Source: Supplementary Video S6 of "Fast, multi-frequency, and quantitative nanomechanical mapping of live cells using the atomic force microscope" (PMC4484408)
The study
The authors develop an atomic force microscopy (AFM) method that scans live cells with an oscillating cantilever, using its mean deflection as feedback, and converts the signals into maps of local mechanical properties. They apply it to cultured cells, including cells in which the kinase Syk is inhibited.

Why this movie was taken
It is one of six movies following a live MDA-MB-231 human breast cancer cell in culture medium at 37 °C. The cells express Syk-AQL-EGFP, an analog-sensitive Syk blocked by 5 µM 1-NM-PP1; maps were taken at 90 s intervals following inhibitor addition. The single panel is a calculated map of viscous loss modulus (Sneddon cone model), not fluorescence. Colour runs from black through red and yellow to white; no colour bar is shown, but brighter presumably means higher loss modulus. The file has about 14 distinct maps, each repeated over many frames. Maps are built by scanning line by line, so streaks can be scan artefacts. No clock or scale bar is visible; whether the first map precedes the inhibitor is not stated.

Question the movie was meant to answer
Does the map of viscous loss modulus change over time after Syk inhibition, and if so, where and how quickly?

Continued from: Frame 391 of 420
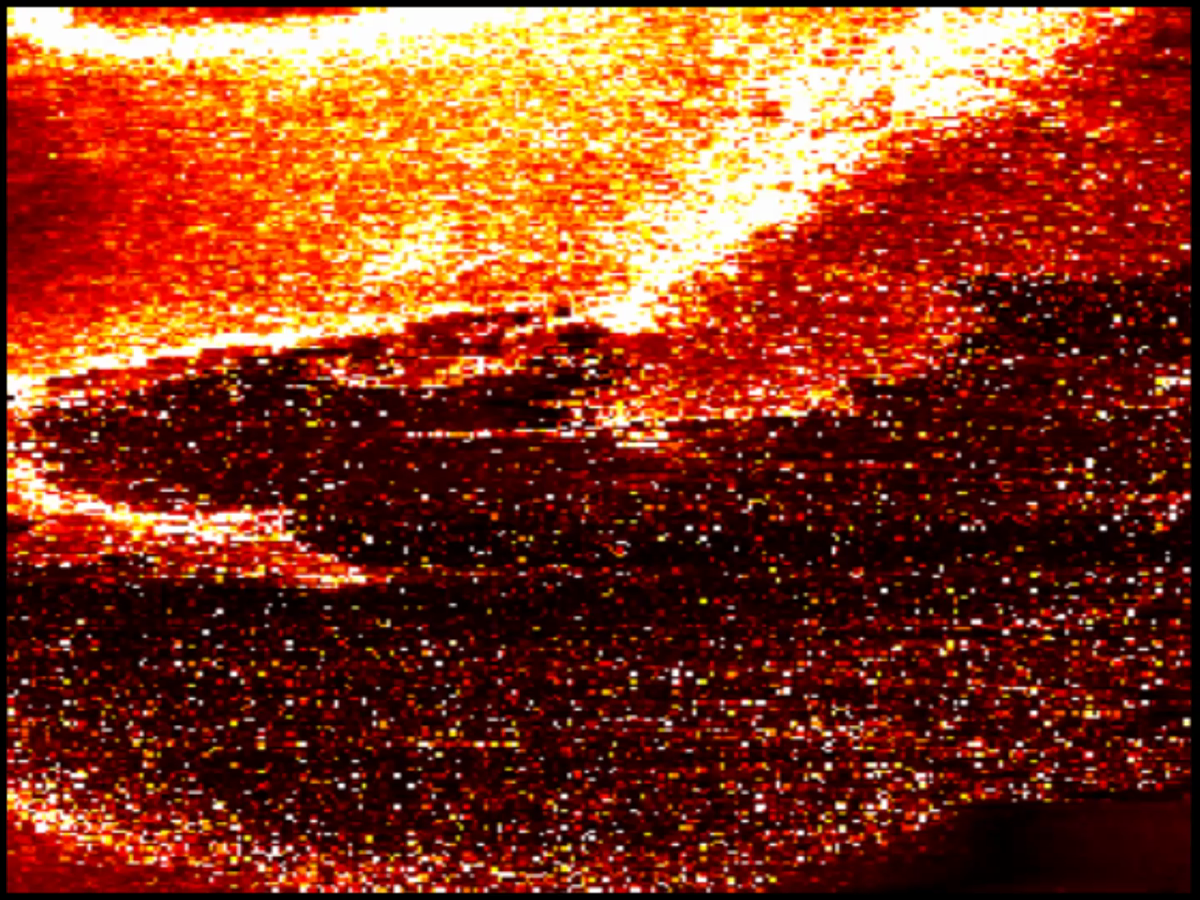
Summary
Taking 30 frames per map and 90 s per map, times run from the first post-inhibitor map (frame 31). The cell's loss modulus probably reflects actomyosin remodelling, cytosol flow through the cytoskeletal mesh, and, in thin cytoplasm, the rigid dish. Within the cell, the companion indentation map (Video S4) is nearly the mirror image of the loss map, so loss values may partly follow tip indentation.

At baseline (frame 1), the cell has a low-loss body, a broad high-loss band and a narrow marginal ridge. By frame 31 the interior is redistributed, with higher loss over the former body and lower loss in the former band; the ridge persists.

By 3 min (frame 91) the margin has withdrawn slightly. By 9 min (frame 211) the high-loss band has moved inward from a largely stationary rim, probably held by adhesions. Between 10.5 and 12 min (frame 271) an opening appears in the thin sheet behind that rim. It breaks through by 13.5 min (frame 301) and lengthens by 15 min (frame 331); part of the remaining lobe retracts between 16.5 and 18 min (frame 391). The interior meanwhile rises and falls, whereas loss of periphery is progressive.

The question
Partly. The map changes after Syk inhibition, and regionally. The largest interior redistribution lies between frames 1 and 31. The margin moves by only about 3-9% of the field height while the high-loss band moves by about 40%, so a simple field shift does not explain it, but the unknown delay prevents giving it a rate. The periphery then changes over minutes: inward movement of the high-loss band by frame 211, an opening at frame 271, breakthrough at frame 301, and further loss to frame 391. Interior loss shows no steady trend. From frame 91 to frame 331 it mostly alternates with every map, in step with the separate neighbour's border, so part of the fluctuation is probably a measurement offset such as alternating scan direction.

Because the cell retracts, many changes may be geometric rather than material. There is one baseline map, one main cell, no vehicle or inhibitor-insensitive Syk control, and many saturated values. In other work, 1-NM-PP1 slowed migration of MDA-MB-231 cells lacking any analog-sensitive kinase (PMC13161952), so off-target effects are possible. The movie cannot assign these changes to Syk.

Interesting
First, the sheet opens behind its rim (frame 271) before the edge gives way (frame 301). Tension may tear or thin cytoplasm between the contractile band and anchored adhesions. The hole is also plain in the deflection movie (Video S1), so I am fairly sure of the opening but unsure of the mechanism. Test with paired AFM height maps, live actin and paxillin imaging, and myosin inhibition.

Second, the interior's apparent storage modulus (Video S5) rises from frame 31 to frame 391, while its loss modulus does not. Elastic stiffening as the cell contracts is one guess; thinning over the dish or a drift in tip contact are others. Syk expression stiffened MDA-MB-231 cells in other work (PMC5431511), so simple loss of Syk activity would predict softening. Low confidence, since the display has no scale bar. Test with calibrated maps, height data, and matched vehicle and inhibitor-insensitive Syk cells, keeping scan directions separate.

Third, the neighbour's corner falls from largely saturated loss to lower loss with a narrow high-loss rim (frames 1 and 91). Its border recedes to frame 121, then steps back and forth with each map. It may share the early response, or the tip may meet its blurred border differently. Low confidence. Test by mapping whole neighbouring cells after vehicle, and after inhibitor in cells with inhibitor-insensitive Syk.

